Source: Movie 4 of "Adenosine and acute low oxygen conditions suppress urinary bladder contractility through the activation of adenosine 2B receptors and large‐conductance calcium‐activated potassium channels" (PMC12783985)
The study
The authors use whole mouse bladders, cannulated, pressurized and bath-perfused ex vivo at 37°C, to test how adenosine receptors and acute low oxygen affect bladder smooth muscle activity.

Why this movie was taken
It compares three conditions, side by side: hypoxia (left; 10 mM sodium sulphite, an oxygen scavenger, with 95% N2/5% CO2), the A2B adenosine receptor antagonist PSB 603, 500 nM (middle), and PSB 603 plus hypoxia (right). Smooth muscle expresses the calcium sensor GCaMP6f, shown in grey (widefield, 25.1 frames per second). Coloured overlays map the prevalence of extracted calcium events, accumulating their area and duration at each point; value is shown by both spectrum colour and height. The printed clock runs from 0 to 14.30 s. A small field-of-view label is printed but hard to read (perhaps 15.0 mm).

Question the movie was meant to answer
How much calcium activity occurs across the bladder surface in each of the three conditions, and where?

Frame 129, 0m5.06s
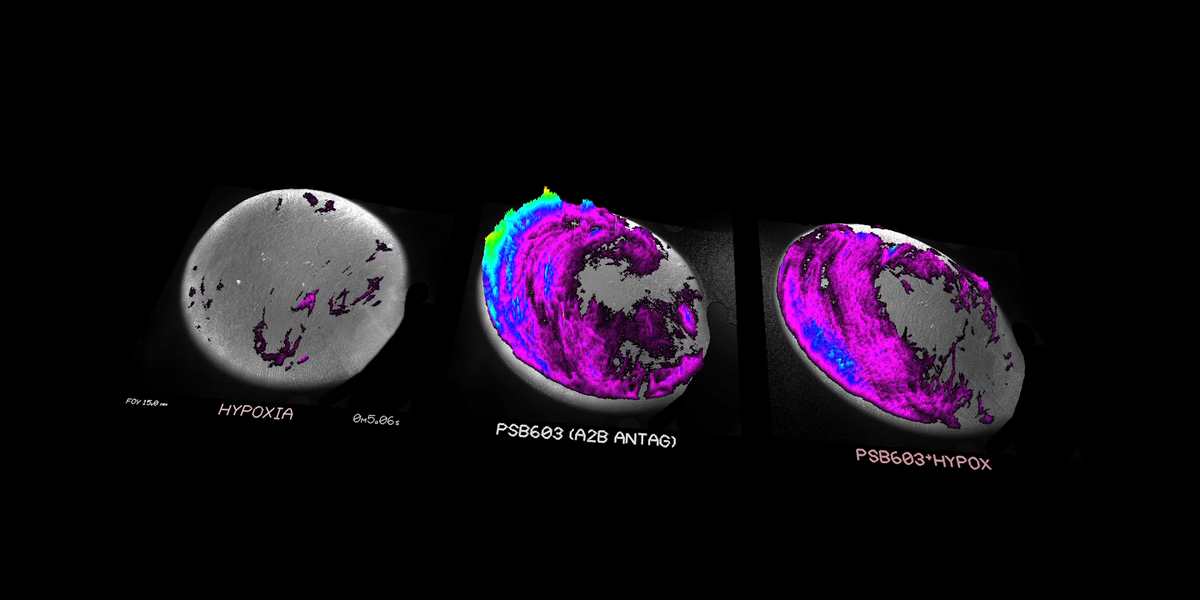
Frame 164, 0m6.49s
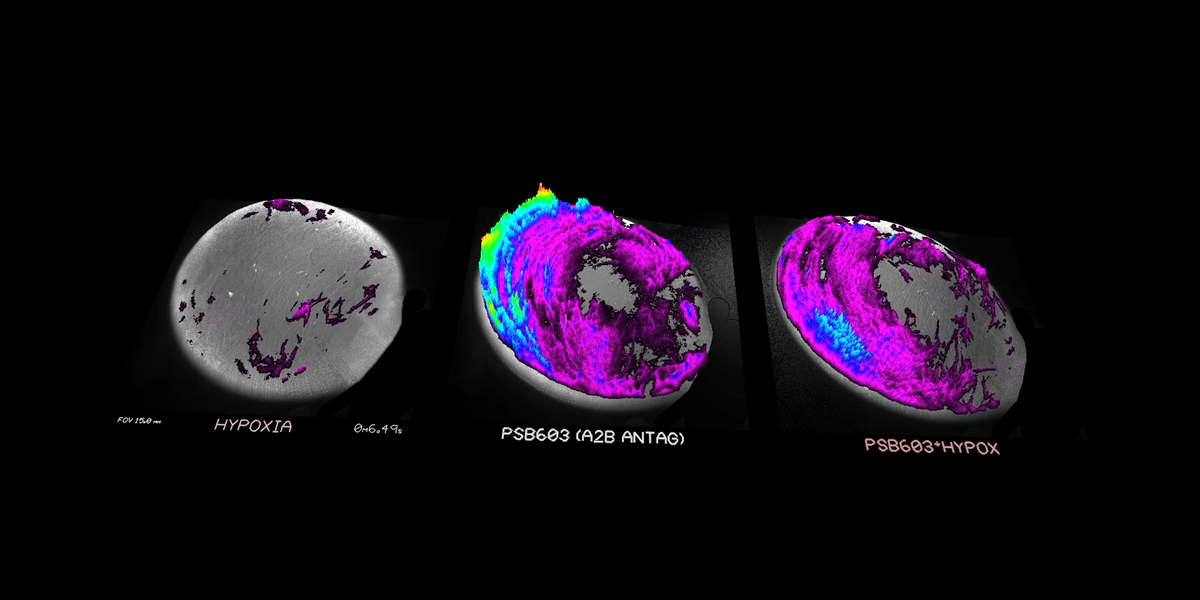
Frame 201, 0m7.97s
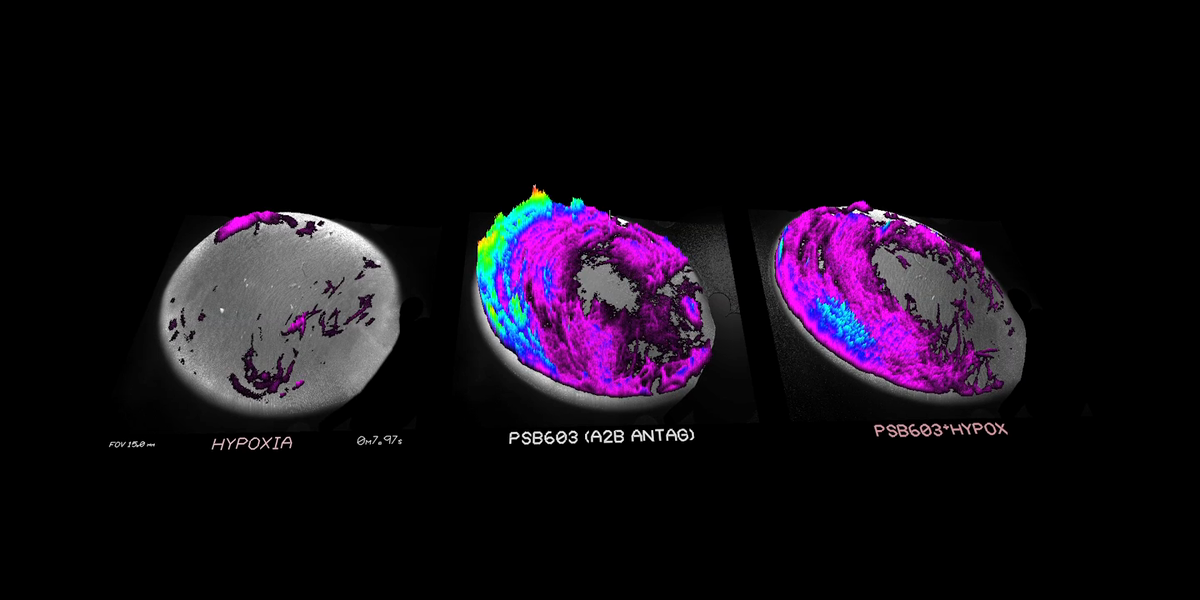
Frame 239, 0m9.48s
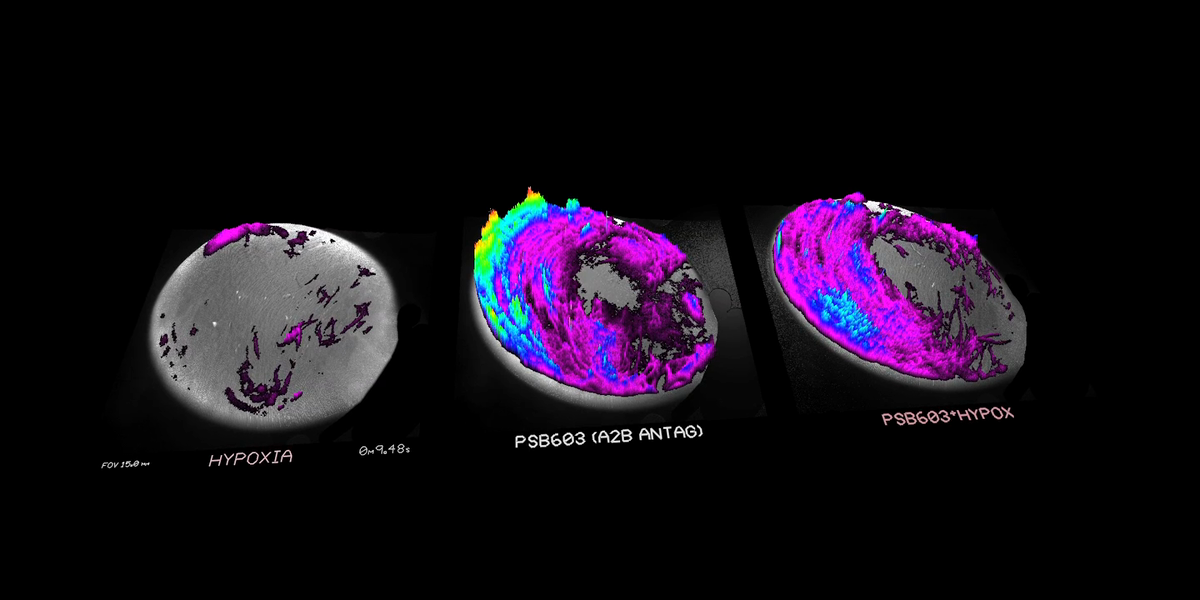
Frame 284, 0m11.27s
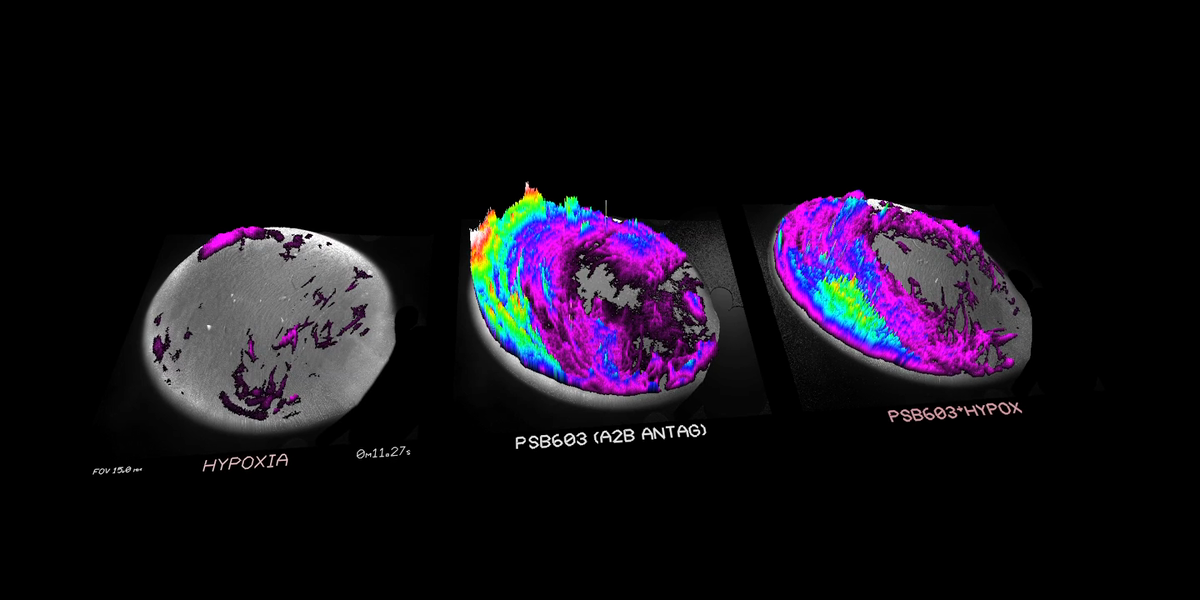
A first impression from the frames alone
Bursts visit regions in a repeating loop, a possible slow rotating activation. In the cumulative map, value rises in the same spatial order twice. Wide recruitment starts from the upper margin and the inner tracts (about 3.5 s), the lower flank then climbs (until about 5.8 s), and the upper flank edge accumulates until about 7.7 s. The order then repeats: upper margin (8 s), tract beside the centre (8.5 s), flank hotspot (9.8 s), flank edge (11.3 s), upper margin again (13.1 s) and tract again (13.5 s). These sites form a closed path with a period near 5 s. Action potentials along bundles are normally much faster than this. The loop could therefore be slow handover across weak transverse coupling, re-entry with long delays, stretch passed from contracting to neighbouring muscle, or independent oscillators with a chance phase order. No continuous front is seen between flank edge and upper margin, and only about two cycles were recorded.

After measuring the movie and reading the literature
Bladder calcium bursts recur without a fixed loop
In one bladder recording, muscle calcium bursts returned about every 5 seconds and took 1-3 seconds to sweep the surface, but the two complete bursts did not visit four regions in the same loop order, so a repeating loop is not supported.

The question was whether calcium bursts in one bladder, under hypoxia with A2B blockade, travel round a fixed loop every 5 seconds. The deciding test, activation maps over many cycles, cannot be run: the movie has two complete bursts and part of a third.

The movie is a cumulative map seen by a moving virtual camera. I registered every frame to the first, converted colour to prevalence and took its time derivative. In Movie 1 the whole-panel derivative matches extracted calcium area at zero lag (r = 0.94).

Part of the observation is real. Bursts peak at 4.5 and 9.8 s and a third begins near 13 s. The tract beside the event-free centre fires at 4.42, 9.28 and 13.98 s. Upper margin and tract precede the lower-flank hotspot in 2 of 2 bursts, and onset maps of the two bursts correlate weakly but significantly (rho 0.32). The route is therefore partly shared.

The repeating loop is not supported. The cyclic order of the reader's four sites matches between bursts at 0 of 3 rise thresholds, although at 90% rise only two sites swap. The outer lower flank is first in burst 1 and third of five sites in burst 2 (half-rise times). Around the proposed centre, timing in burst 1 does not predict burst 2 (rho 0.00), and intervals range from 3.6 to 6.7 s. In burst 2, fronts reach the hotspot from both sides; in burst 1 only the outer front is clear. A one-turn template scores 1.27 here, within the range of four other panels (1.15-1.50) and far below a synthetic rotor (2.43).

Several measurements favour the loop. The template beats a lenient permutation limit (1.08), directional bias is the strongest of five panels, and tract intervals are nearly equal. In cycle 2, activity creeps along the upper-left edge from 11.2 to 13.1 s, filling the gap the first reader noted, so one turn can be drawn. Cycle 1 shows no such turn, and the authors warn of fluorescence bloom at this rim.

The best account is ordinary: partly stable starting sites, near-regular bouts and slow, variable spread. What couples the regions is untested. The paper plots regular, coincident bouts in this condition (Fig. 6B) and attributes them to coherent spread of waves. Its peer review file shows activation maps spanning 4 s and states that no two wave patterns were the same. The burst-to-burst order was not measured in other movies, and none repeats this condition.

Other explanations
1. Slow re-entry round the left half. About 0.06. For: from 9.2 to 14.0 s activity passes tract, hotspot, flank edge, upper-left corner, upper margin, tract, 1 of 1 complete cycle-2 turn; its template score (1.27) exceeds a sector-permutation 95% value (1.08). Against: 0 of 1 for cycle 1, where sectors fire almost together or drift the other way. Scores are as high without any known rotor: 1.50 in PSB 603, 1.44 and 1.39 in Movies 1 and 2, 1.15 in another PSB 603 bladder; synthetic rotor 2.43. The permutation test was lenient: the panel's best of 32 centres was compared with permutations at that centre, over a coarser search.

2. Independent regional oscillators with chance phase. About 0.07. For: intervals of 3.6-6.7 s by sector. Against: burst 1 recruits most of the active half within about 1.5 s, and the onset maps correlate.

3. Handover by stretch. About 0.05, untested: no pressure or wall-motion record. Authors call contractions largely isometric.

4. Camera, colour-scale or accumulation artefact. About 0.02 for the bursts. Registration holds, and in Movie 1 whole-panel prevalence rate matches extracted calcium area (r 0.94 at zero lag). That check is global, not regional; edge bloom and relief do limit the margin arc.

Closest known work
Nearest: PMC12783985 (source; opened: passages, Methods, Fig. 6, review file). Same preparation and indicator. Same: recurrent bouts, seconds-long wave spread, variable routes. Differs: its activation maps are from another recording whose condition is not stated, and no loop is claimed.
PMC6335571 (opened, passages): isolated juvenile rat bladder micromotions start at dome and base and spread longitudinally. Same: multi-focal spread. Differs: wall movement, not calcium; no rotation in the passages read.
PMC13134435 (opened, passages): review; detrusor action potentials propagate via gap junctions. No re-entry in the passages read.
PMC10511590 (title and abstract opening only): PRIM whole-bladder imaging.
One search for bladder re-entry or rotors returned no bladder report, but it covers open titles and abstracts only.
What is left as new: only a per-region timing of two bursts in this one recording; no new phenomenon.

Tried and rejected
Plane-wave fits explained little (R2 0.12, 0.34, 0.25), so fitted speeds (5-10 mm/s, assuming an 8 mm bladder) are not relied on.
Angular-harmonic power about the bladder centre was strongly one-directional here (0.283 against 0.033) and opposite in the PSB 603 panel (0.039 against 0.164). It is compatible with top-to-bottom spread within bursts and was not taken as rotation.
One-turn template: no excess over other panels. The best early-window turn ran opposite to cycle 2's, but it started at 4.8 s, after burst 1's peak, and the matching top fits use a different centre, so I no longer use it as evidence on burst 1.
A first latency script failed on array shape and was rerun.
Movie 1 events and the Movie 2 baseline panel have similar burst times (total-rate r only 0.52) and may be one recording, so they are not counted as independent.
Not run: order correlation between bursts in the other panels; full-length phase maps (raw data not supplied).

